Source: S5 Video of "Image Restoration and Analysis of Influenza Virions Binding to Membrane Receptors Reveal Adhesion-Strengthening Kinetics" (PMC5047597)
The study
The authors film single X31 (H3N2) influenza virions meeting glass-supported lipid bilayers that carry different sialic acid glycolipids, and develop an image restoration algorithm, STAWASP, for dim particles in noisy videos.

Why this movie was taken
It is the GM3 condition (1 mol% GM3, 1% POPG, 98% POPC), after STAWASP, which averages each pixel over time in segments split where neighbouring pixels change together. There are no cells. Virions carry the membrane dye R18 and appear as white spots on a dark background; the bilayer is unlabelled. TIRF (561 nm, 100x objective) lights only about 100 nm above the glass. Virus was loaded into a microfluidic channel, flow was stopped, and recording began about 60 s after loading, at 25°C. Single panel, 512 x 512 pixels, about 82 µm across (0.16 µm per pixel). One frame per second (100 ms exposure), 300 frames, about 5 min. No clock or scale bar is printed.

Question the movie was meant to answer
Do virions bind to a GM3 bilayer, how often, and how long does each stay?

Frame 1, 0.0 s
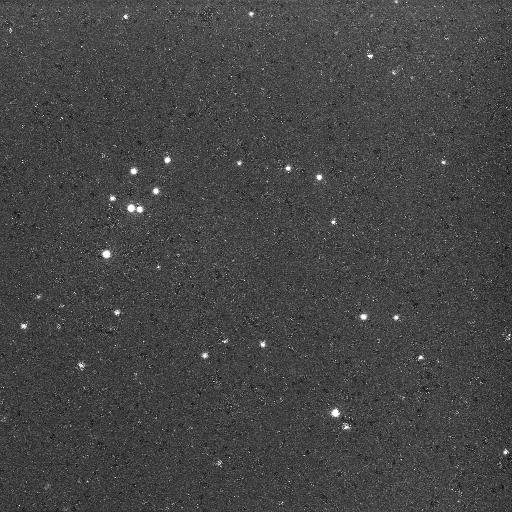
Influenza virions are meeting a fluid lipid bilayer whose only sialic acid receptor is GM3, a short ganglioside with one α2,3-linked sialic acid close to the membrane surface. Each X31 virion carries hundreds of haemagglutinin trimers. From other work, a single haemagglutinin site holds sialic acid only weakly, at millimolar affinity, so lasting attachment needs several bonds at once, built as mobile glycolipids gather under the particle. Neuraminidase on the same envelope can cut those receptors and favour release. H3 haemagglutinins such as X31's generally prefer α2,6 linkages, so GM3 is probably a modest receptor, and the experiment asks how often virions land and how long they stay.

About a minute after loading, roughly 25 distinct virions or small clusters already lie within about 100 nm of the glass, sparse over a field 82 µm wide, with fainter candidates near the noise. They probably landed before recording began, so their arrival times are unknown. Their differing brightness could reflect R18 load, particle size, aggregation or height above the glass; two bright neighbours sit only about 1.5 µm apart. One frame cannot separate GM3-bound virions from ones held at bilayer defects or briefly passing; persistence will have to test that.

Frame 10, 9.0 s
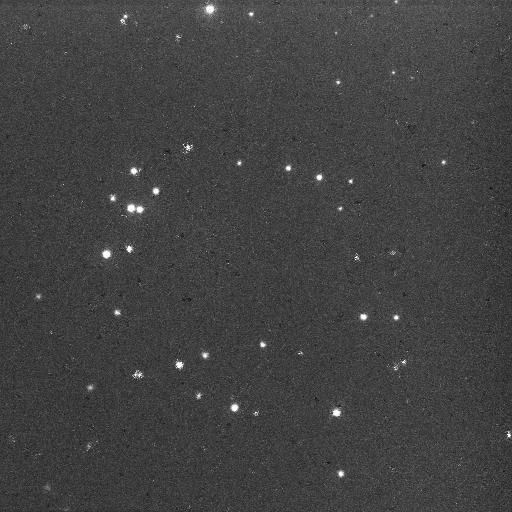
Virions on the GM3 bilayer are separating into firmly held and briefly visiting particles. About 20 of the starting particles, including the close pair, keep their positions for 9 s, as expected if many haemagglutinin–GM3 bonds share the load, though adhesion at bilayer defects would look the same.

New arrivals also settle. Three reach the surface by 2 s and remain. One of them, in the lower part of the field, shifts about 1 µm before stopping by 4 s, perhaps because it rolled or slid on a few weak bonds until enough GM3 gathered beneath it. Another, first seen at 6 s, moves between 6 and 8 s.

Other particles leave: one long-held virion is gone by 6 s, and another vacates its site between 6 and 9 s. Whether neuraminidase helped cannot be seen. Many grainy, little-averaged spots appear in only one sampled frame, probably near-surface diffusion or failed attachments. Several of the original 25 had gone by 2 s, so not all were bound.

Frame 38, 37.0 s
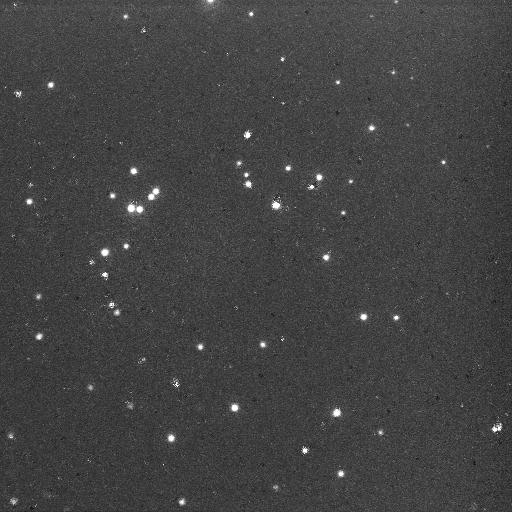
The GM3 bilayer is gaining virions faster than it loses them: about fifteen newcomers settle and stay, while most virions held at 9 s remain, so the held population rises from about 32 to nearly 50. With flow stopped, diffusion, perhaps helped by settling, probably supplies them. One is present by 14 s beside a held virion and stays through 37 s; others settle one by one from about 19 s onward. A particle that landed at 6 s jitters within about 1 µm until 20 s, then stops for good, as if enough GM3 had finally gathered beneath it.

Stays vary widely. At least two virions seen at 9 s are gone by 14 s, two more are seen only at 14 and 18 s, and one persists from about 16 to 32 s before vanishing. Such a spread fits differing numbers of weak haemagglutinin–GM3 bonds, though bilayer defects could also hold the longest-lived.

Some held virions relocate: between 20 and 22 s one jumps about 1.5 µm, then holds, while most neighbours stay fixed, excluding stage drift. Breaking and re-forming bonds, perhaps with neuraminidase cutting, could allow this; unattached visitors show no common direction, so residual flow is unlikely to push it. A newcomer likewise appears to shift between 23 and 28 s before holding.

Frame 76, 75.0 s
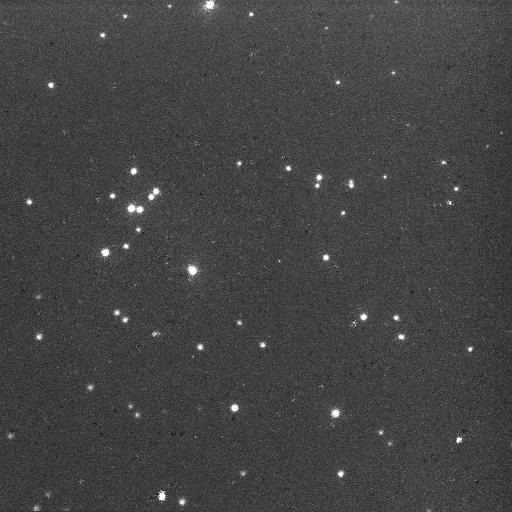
Turnover on the GM3 bilayer continues, but a stable population is building: about 40 virions hold their sites from 37 to 75 s, and about fifteen newcomers settle and stay, appearing at different times from 39 s onward. Many bonds per particle, or defects, probably hold the persistent ones. The most striking is a very bright particle, probably an aggregate or heavily loaded virion, that lands near the centre at 72 s and has not moved by 75 s.

A few newcomers stop within about 2 µm of a held virion, making new close pairs. That is roughly what random landing would give at this density, so it is no sign of receptor-rich patches.

Release also continues. One virion still in place at 50 s has left by 56 s. Another shows how an attachment fails: after holding until 40 s it slides about 2.6 µm in three seconds, stays restless there, and is gone after 53 s, probably because too few haemagglutinin–GM3 bonds remained. The large particle at the field's edge, probably an aggregate, shifts about 1 µm between 62 and 69 s while others stay fixed.

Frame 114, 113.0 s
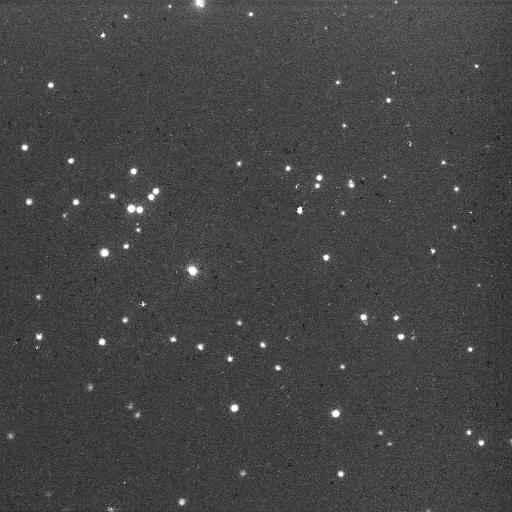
Virions keep accumulating on the GM3 bilayer at about the earlier pace, so neither the particle supply nor the open binding sites seem close to exhausted. About fifteen newcomers settle and stay: two below the main group by 88 s, others by 94 and 100 s, and several more by 107 s. Most held virions keep their places, including the very bright particle that landed at 72 s near the centre and has not moved since. Those first seen at 113 s are still untested.

Most newcomers stop more than 4 µm from a held virion, so arrivals show no preference for local patches.

Release remains individual: one member of a close pair holds through 100 s and is gone a second later, while its partner, about 1.5 µm away, stays. Its last haemagglutinin–GM3 bonds probably failed together, by chance or after neuraminidase cutting. A different bright particle, seen near the lower edge at 75 s, was only a visitor, gone by 81 s. The edge aggregate shifts again, about 1.5 µm between 81 and 88 s, then holds, perhaps by stepwise bond exchange.

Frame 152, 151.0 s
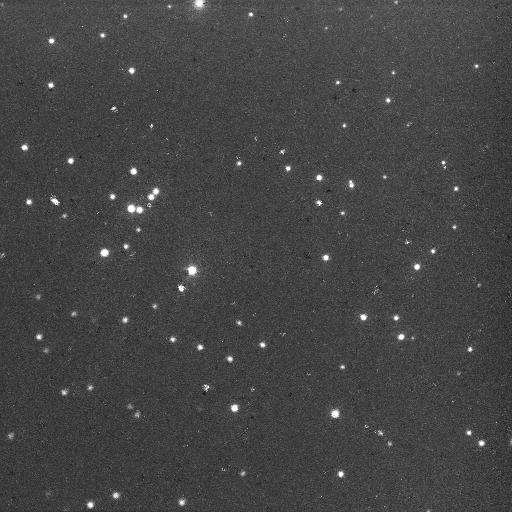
Virions still bind the GM3 bilayer faster than they leave, but the net gain is about half that of the previous interval: about ten newcomers settle and stay, while at least four held virions vacate their sites. That could be chance or a thinning supply from the still fluid. The bright virion near the centre at 113 s was only a visitor, gone by the next second.

Losing a site need not mean escaping. One member of a close pair breaks away between 123 and 124 s and can be followed second by second as it walks about 3 µm from its partner within six seconds, then wanders there until 151 s without leaving the surface. It probably keeps a few haemagglutinin–GM3 bonds while exchanging the rest. Another held virion slides about 2.8 µm between 149 and 150 s, a little farther by 151 s, and keeps its brightness. Steps this large in a second resemble the gliding reported for a virus of X31's parent surface type, Aichi H3N2, on glycoprotein-coated glass, which a neuraminidase inhibitor stopped (PMC5366856); whether neuraminidase acts here cannot be seen. Two others simply vanish, by 119 and 126 s.

Most virions and the edge aggregate stay fixed, consistent with many bonds or defects holding them.

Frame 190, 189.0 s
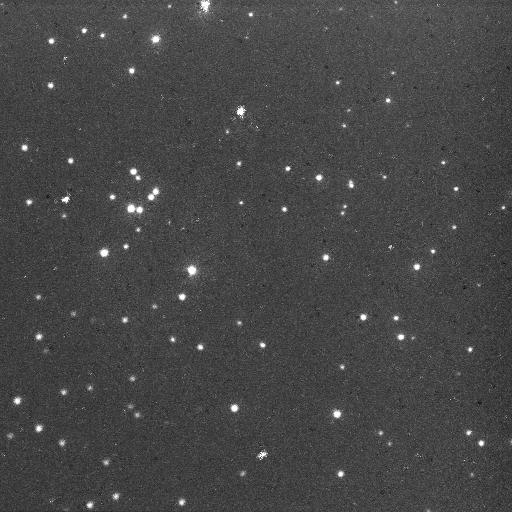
Virions are again binding the GM3 bilayer clearly faster than they leave. About a dozen newcomers keep or nearly keep their places, some by 157 s and others between 161 and 189 s, while two long-held bright virions vanish between 161 and 164 s. The smaller gain in the last interval was therefore probably chance, not a failing supply.

Between held and lost lies a creeping state. The virion that broke away from its pair at 124 s still wanders, reaching about 5 µm from its 151 s position without escaping. It is not always moving: it sits still from about 163 to 167 s, moves on, and pauses again near 186 to 189 s, as if bonds build up and then fail. Another creeps about 1.4 µm between 151 and 164 s beside the brightest held virion, then stays put, probably because enough haemagglutinin–GM3 bonds formed to stop it. Bond exchange, perhaps with neuraminidase cutting, could drive this. A bright arrival at 176 s still roams at 189 s, and the edge aggregate shifts again.

Many contacts fail: two visitors beside a held virion at 157 s are gone by 164 s.

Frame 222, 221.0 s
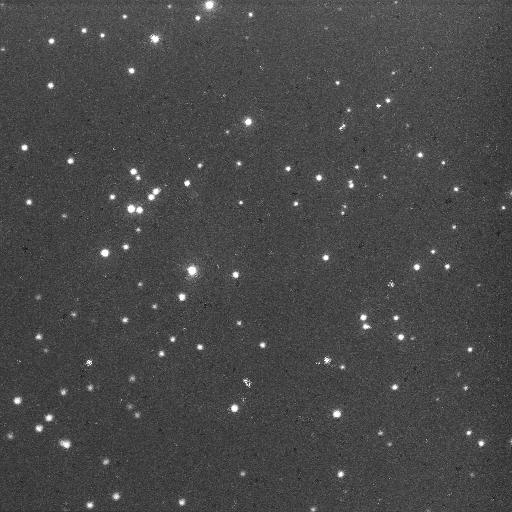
Virions are still accumulating on the GM3 bilayer, now mainly because so few leave: almost every virion held at 189 s keeps its place, while about fifteen newcomers settle and stay. About six are in place by 200 s and the rest by 205 to 221 s, so supply and open sites still look ample.

Creeping can end in either capture or escape. A bright virion roaming at 189 s has stopped about 2 µm away by 194 s and then holds. The virion that broke away from its pair at 124 s ends some 80 s of wandering at 205 s and then stays put. It stops on the very spot, within about 0.1 µm, where it had paused from 163 to 167 s, which hints at a local anchor such as a defect or receptor-rich patch, though one return could be chance. Conversely, a newcomer holds from 198 to 212 s, moves about 2.7 µm, and is gone by 221 s, probably on too few bonds. Two other restless particles leave, one by 194 s and one by about 210 s. Neuraminidase could contribute, but loss of weak bonds by chance would suffice.

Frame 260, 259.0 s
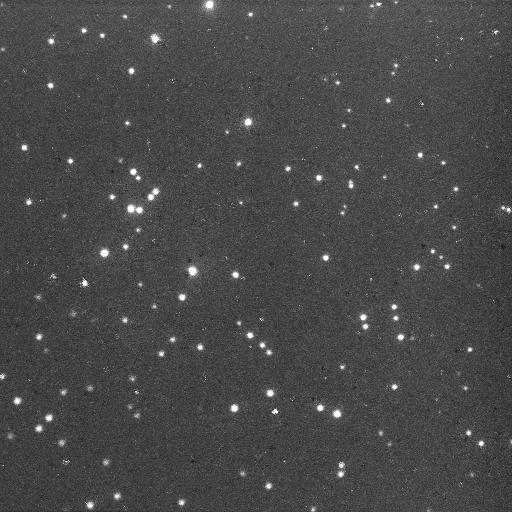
Virions keep collecting on the GM3 bilayer, so after more than four minutes neither supply nor binding sites look limiting. About a dozen newcomers settle and stay, one at a time from 223 to 257 s. Four or five of them settle between 243 and 253 s, no more than irregular random landing would give. Roughly half stop within 3 µm of a held virion, but at this crowding chance alone would put about two-fifths there, so receptor-rich patches remain unproven.

Release continues one virion at a time. The brighter member of a nearly touching pair leaves between 227 and 234 s while its dimmer partner stays, and at least three other held virions are gone by 259 s. Attachment can also be short: one bright virion sits still from 236 to 253 s, then vanishes, probably because too few haemagglutinin–GM3 bonds formed, with neuraminidase perhaps helping. A restless particle at 246 s stops about 1.7 µm away a second later, again suggesting capture after creeping.

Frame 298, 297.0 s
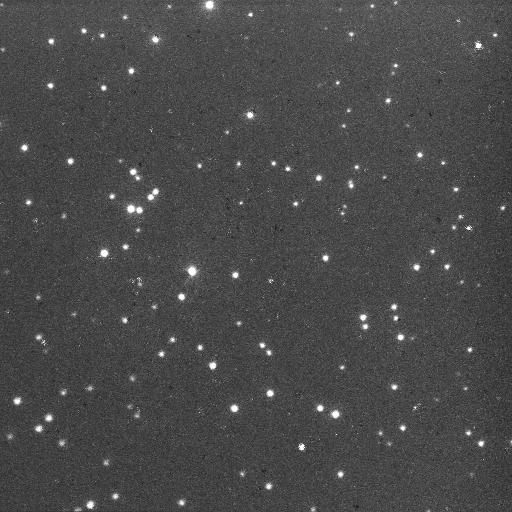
Virions on the GM3 bilayer have come close to balance between arrival and loss. About six newcomers prove lasting, two or three of them between 274 and 284 s, while about six held virions leave; the bright ones first seen at 297 s are untested. Brief visitors still touch the surface about as often as before, so the fluid has probably not run out of virions. An earlier dip reversed, so this one may be chance too.

Release remains individual: one member of a close pair is gone by 265 s, and one of a row of three by 291 s, while their neighbours hold. A shorter attachment sits still from 282 to 294 s, then is gone.

Long attachment does not lock a particle in place: a bright held virion shifts about 1.2 µm between 272 and 278 s, then holds, probably by bond exchange. Another roams within a few micrometres from 272 s on without stopping or escaping.

Most virions outlast the interval, so many stays exceed the recording and their true durations remain unmeasured; bilayer defects could still explain some.

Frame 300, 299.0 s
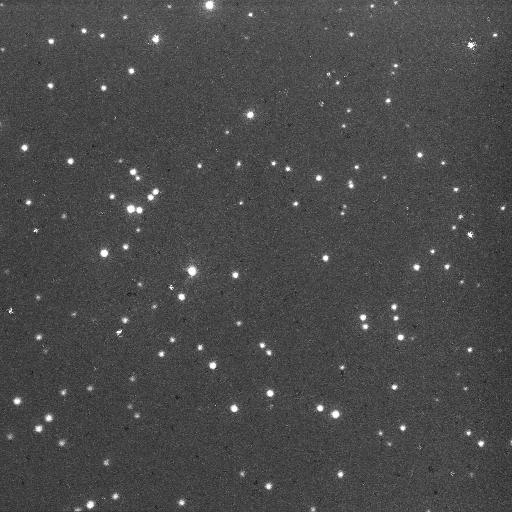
Over these last two seconds, the firmly held virions, now about 125 against about 25 at the start, essentially all keep their places on the GM3 bilayer. This fits many haemagglutinin–GM3 bonds sharing the load and release taking far longer than seconds.

Movement is confined to loosely attached particles. One of the bright newcomers from 297 s is gone a second later, so it was only a visitor. Another creeps about 1 µm, and a third holds for a second and then shifts about 1 µm. They probably swap a few weak bonds as they go, with or without neuraminidase. Several grainy arrivals at 299 s, one beside a long-held virion, remain untested.

Overall, virions accumulate on the GM3 bilayer, with stays ranging from about a second to beyond the recording. This movie alone cannot separate GM3 from defects, but the study's companion recordings can help. A bilayer with asialo-GM1, which carries no sialic acid, ends with only about ten bound spots, and one with GM1 with 20 to 30. Most of the holding seen here therefore probably depends on GM3, provided virus dose and bilayer quality were similar.

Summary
Influenza virions bind a supported bilayer through haemagglutinin contacts with GM3. From other work, each contact is weak, with millimolar affinity, so lasting attachment needs several bonds at once (PMC6107293); viral neuraminidase can cut receptors and may favour release. About 25 virions lie at the surface at 0 s. Some leave within seconds, but about 18 keep their sites through 299 s. Lasting newcomers settle singly throughout, roughly 105 still held near the end, so the population reaches about 60 by 75 s, 85 by 151 s, and 125 by 299 s. Gain looks smaller between 113 and 151 s, recovers, then nears balance between 259 and 297 s. Brief visits continue at a steady rate, so chance is likelier than a failing supply. Individual virions also leave: a close pair loses one member just after 100 s and another between 227 and 234 s. Held virions dim only by about a tenth, so these abrupt losses are not bleaching. Others creep or hop 1–5 µm before stopping or vanishing, probably by exchanging bonds.

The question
Largely answered. Virions do bind to the GM3 bilayer: the same sites stay occupied at 0, 75, 151, 259 and 299 s. Lasting arrivals average a little over 20 per minute across about 6,700 µm². Stays range from about a second (a bright visitor at 297 s), through 10–20 s (one virion held from 236 to 253 s), to beyond the recording. The longest stays cannot be measured, and temporal averaging could hide a quick replacement at one site. Counted the same way, companion recordings end with about 10 spots on asialo-GM1, which has no sialic acid, 20–30 on GM1, about 130 on GM3 and over 500 on GD1a. Most binding here therefore probably needs an accessible sialic acid, not just a defect. The caveats are one field per lipid and an unknown virus dose: brief visits were also fewer on asialo-GM1.

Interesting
1. Attachment strengthens with age, or two populations exist. Newcomers that last 10 s are lost at about 1.9 per virion-minute over the next 10 s, about 0.3 between 20 and 40 s, and below 0.1 beyond 80 s. The pattern is clear, the cause uncertain. In a model of another virus on mobile glycolipids, virions had to gather at least four receptors to hold (PMC3828148). Test: plot release against bound age at several GM3 densities and with slower receptor diffusion.

2. Virions move without escaping. One member of a close pair breaks away at 124 s, wanders for about 80 s, and stops at 205 s (compare 122, 151, 189 and 221 s). Long-held virions instead stay within about 30 nm. Bond exchange or neuraminidase cutting could drive the wandering; the movement is certain, the mechanism a guess. Test: track with and without zanamivir, which stopped such motion on glycoprotein-coated glass (PMC5366856).

3. Some spots may be anchors. That wanderer stops within about 0.1 µm of where it had paused at 163–167 s, and the edge aggregate moves about 1.7 µm away by 151 s, then returns by about 204 s to the site it held at 75 s. Two cases could be chance. Test: map repeated stops in longer recordings and compare them with labelled bilayer defects.

